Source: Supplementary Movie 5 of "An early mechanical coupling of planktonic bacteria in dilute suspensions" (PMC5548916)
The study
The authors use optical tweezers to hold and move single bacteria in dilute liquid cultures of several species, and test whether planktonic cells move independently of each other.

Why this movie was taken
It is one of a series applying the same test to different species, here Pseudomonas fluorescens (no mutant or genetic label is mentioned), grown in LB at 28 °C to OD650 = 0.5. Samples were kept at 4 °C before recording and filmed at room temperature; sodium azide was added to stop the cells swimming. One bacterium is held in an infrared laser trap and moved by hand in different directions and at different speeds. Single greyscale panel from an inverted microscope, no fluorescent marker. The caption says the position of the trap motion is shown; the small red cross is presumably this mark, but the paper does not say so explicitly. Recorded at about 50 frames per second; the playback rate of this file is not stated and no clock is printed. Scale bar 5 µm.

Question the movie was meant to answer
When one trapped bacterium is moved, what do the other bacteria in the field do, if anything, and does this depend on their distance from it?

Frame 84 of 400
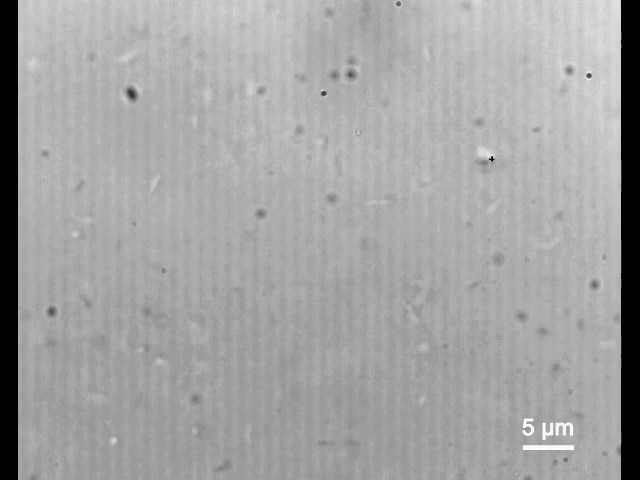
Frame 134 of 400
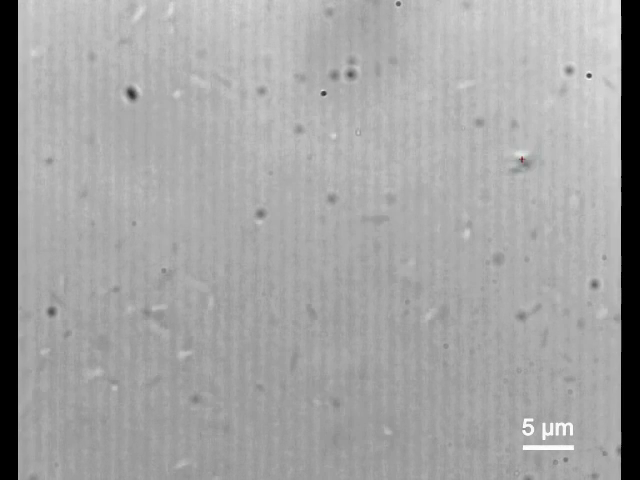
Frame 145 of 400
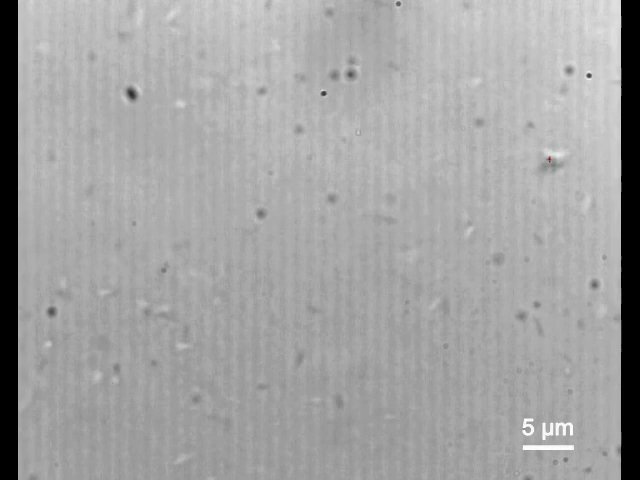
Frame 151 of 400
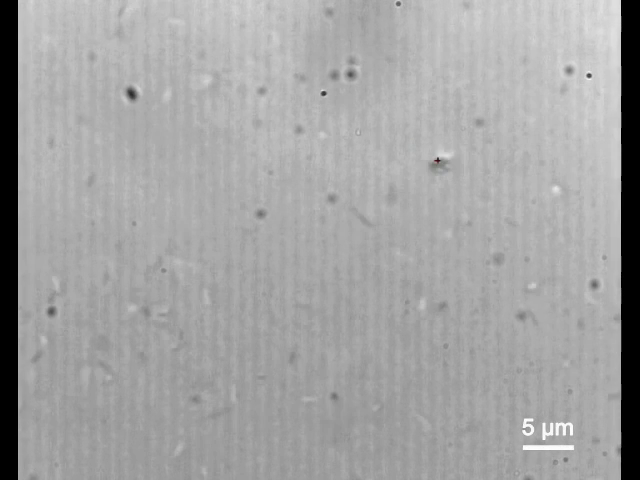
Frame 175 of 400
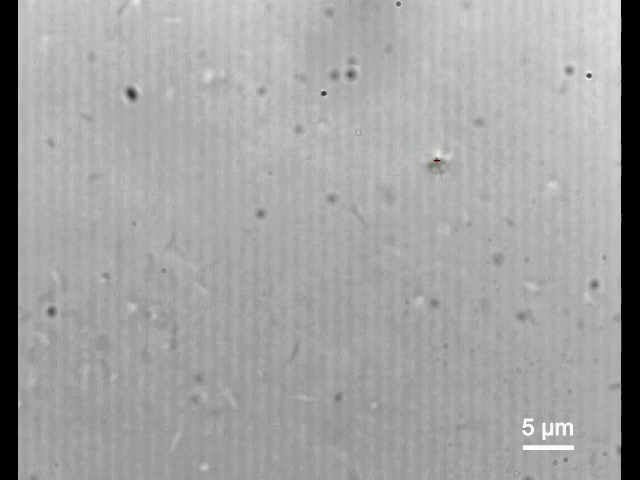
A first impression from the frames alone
Following at middle distances is stronger than flow around the load should give, suggesting an unseen link. Seen: several cells move about 1.5-4 times the earlier flow estimates, such as 2.1 µm at 13 µm to the side for a 7.5 µm stroke (238-244) and 2.4 µm nearly 14 µm ahead for 6.5 µm (363-366). The measured following changes little from under 5 µm to 8-13 µm. Established: flow in open liquid falls roughly as one over distance, glass walls weaken it further, and projected distance underestimates true distance, so the open-liquid estimate is generous. Inference: a soft, continuous extracellular matrix could carry force further. A larger true load, diffusion during missing time and loss of fast-turning cells from tracking could inflate the excess.

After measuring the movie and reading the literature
Neighbours follow roughly as fluid flow predicts
When a clump of bacteria held in a laser trap is pulled through liquid, cells around it move, on average, with roughly the pattern and distance fall-off expected of fluid pushed by an object somewhat larger than it looks, so this movie alone does not call for an invisible tether, though it cannot exclude one.

The decisive tests are missing: no tracer beads, no measured load height, no cell depths, no wall-corrected model. What follows rests on the pattern of motion in one recording, with a partial check in a second.

The first reader saw cells 8-16 µm from a dragged load move further than flow should allow, and proposed a hidden matrix. The movement is real. One quoted cell, 13.3 µm ahead, moved 2.36 µm in a 6.6 µm stroke. The other I confirmed only by eye.

I reduced the file to its 160 distinct images, removed the static background, and matched visible cells between images. Following falls steadily with distance. In line with the stroke the median fraction is 0.55 at 3-5 µm, 0.30 at 8-11 and 0.15 at 14-18; beside it, 0.36, 0.16 and 0.07. It is not flat, and nothing is special about middle distances. Rest periods, rotated steps and shuffled steps give no following.

Over 534 cell-steps from 48 load steps, the average pattern resembles fluid around a dragged object. At 10 µm, in-line cells follow twice as far as side cells, decay is close to one over distance, and 86% of 210 oblique cell-steps that moved swerve in the predicted direction. One effective radius, about 1.75 µm, serves the axis from 3 to 18 µm. P. stutzeri in Movie 6 shows a similar decay.

Several measurements cut against a complete flow account. The load looks 1.0-1.2 µm in radius. The fitted radius does not follow its visible area. In stroke 361-366 all five tracked cells within 18 µm are high, not just the quoted one. The model explains 54% of the variance, the radial term exceeds the isotropic one, and a small part of the response at 10-18 µm comes one image late. A taller, stacked load, unseen cell depths and glass walls might account for these; that is inference.

An entangled polymer liquid is not excluded, since an incompressible viscoelastic medium gives the same spatial pattern. There was no recoil, but at only five stops.

The unseen link is the source paper's own conclusion, based on B. subtilis pairs, and a reviewer had raised 1/r hydrodynamics. Its silica control shows a passive peak at the drive frequency, which weakens the stated 10 µm limit for flow. What is added here is a distance and angle profile for one movie. Free tracer beads in filtered medium, beside a load of known height, would decide.

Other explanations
1. Entangled polymer liquid moving as an incompressible continuum (the paper's reading): about 20-25% likely to be needed here. For: B. subtilis moduli, washing and dilution series; the unexplained scatter and late component in this movie. Against: same spatial law as water, no recoil (5 stops). Pattern alone cannot separate it from water.

2. Compressible or drained network, or discrete tethers: about 5%. A drained network should weaken the radial term; it is larger here (1.51 against 1.03), but in Movie 6 the two are about equal and very slightly the other way (5.4 against 5.9 px). Tethers on a few cells could hide in the broad spread and were not tested.

3. Whole-field drift: not the source. Rest displacement has median 1 px and mean near 0.

4. Tracking or codec artefact as the source of motion: not the main cause (nulls). Static detections (0-39% by bin), possibly stuck cells or codec ghosts, lower the averages. Codec delay could produce the late component, but high- and low-contrast cells show it equally (0.22, 0.23), which does not favour this.

5. Scale-bar error: the ratio of fitted radius (about 18 px) to visible edge (about 11 px) does not depend on scale.

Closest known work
Nearest: PMC5548916 (source, opened). Same claim and same proposed cause. Differs: numbers come from B. subtilis pairs; Movie 5 has no distance or angle profile. What is left as new is only that profile and its comparison with point-force flow, which is a re-analysis and not a new phenomenon.

PMC4901545 (passages opened): a bead driven by tweezers, many neighbours tracked, response ratio against distance in actin with and without crosslinker. Same design; no bacteria.

PMC6423281 (abstract only): flow around a heated bubble described by a point force. Same flow form, other system.

The 1/r flow around a dragged particle is established knowledge, not checked in a paper here.

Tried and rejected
- Global peaks of the ensemble correlation maps sat at zero (static features); only the secondary lobes, read by eye, show following. Replaced by single-cell matching.
- Whole-stroke chained tracks: few survive (9, 27, 34 at 4-8, 8-13, 13-18 µm; median radii 1.9, 1.6, 1.7 µm). Some strokes disagree strongly: 0.43 (251-261, n=4), 0.53 (194-204, n=1), 0.77 (289-301, n=1), 3.32 (271-284, n=1).
- Fitted radius against load area by epoch: no positive relation, so load growth as the explanation of stroke-to-stroke change is not supported.
- Recoil after stops: none, but 5 stops only.
- In Movie 6 the side radius at 16-22 µm (2.83 µm) is not below the axis value (2.65 µm), unlike the main movie.
- Blob size compared between movies as a scale check: smaller in pixels in Movie 6, as expected; not pursued.
- Literature searches for a flow map around a dragged bacterium found none.

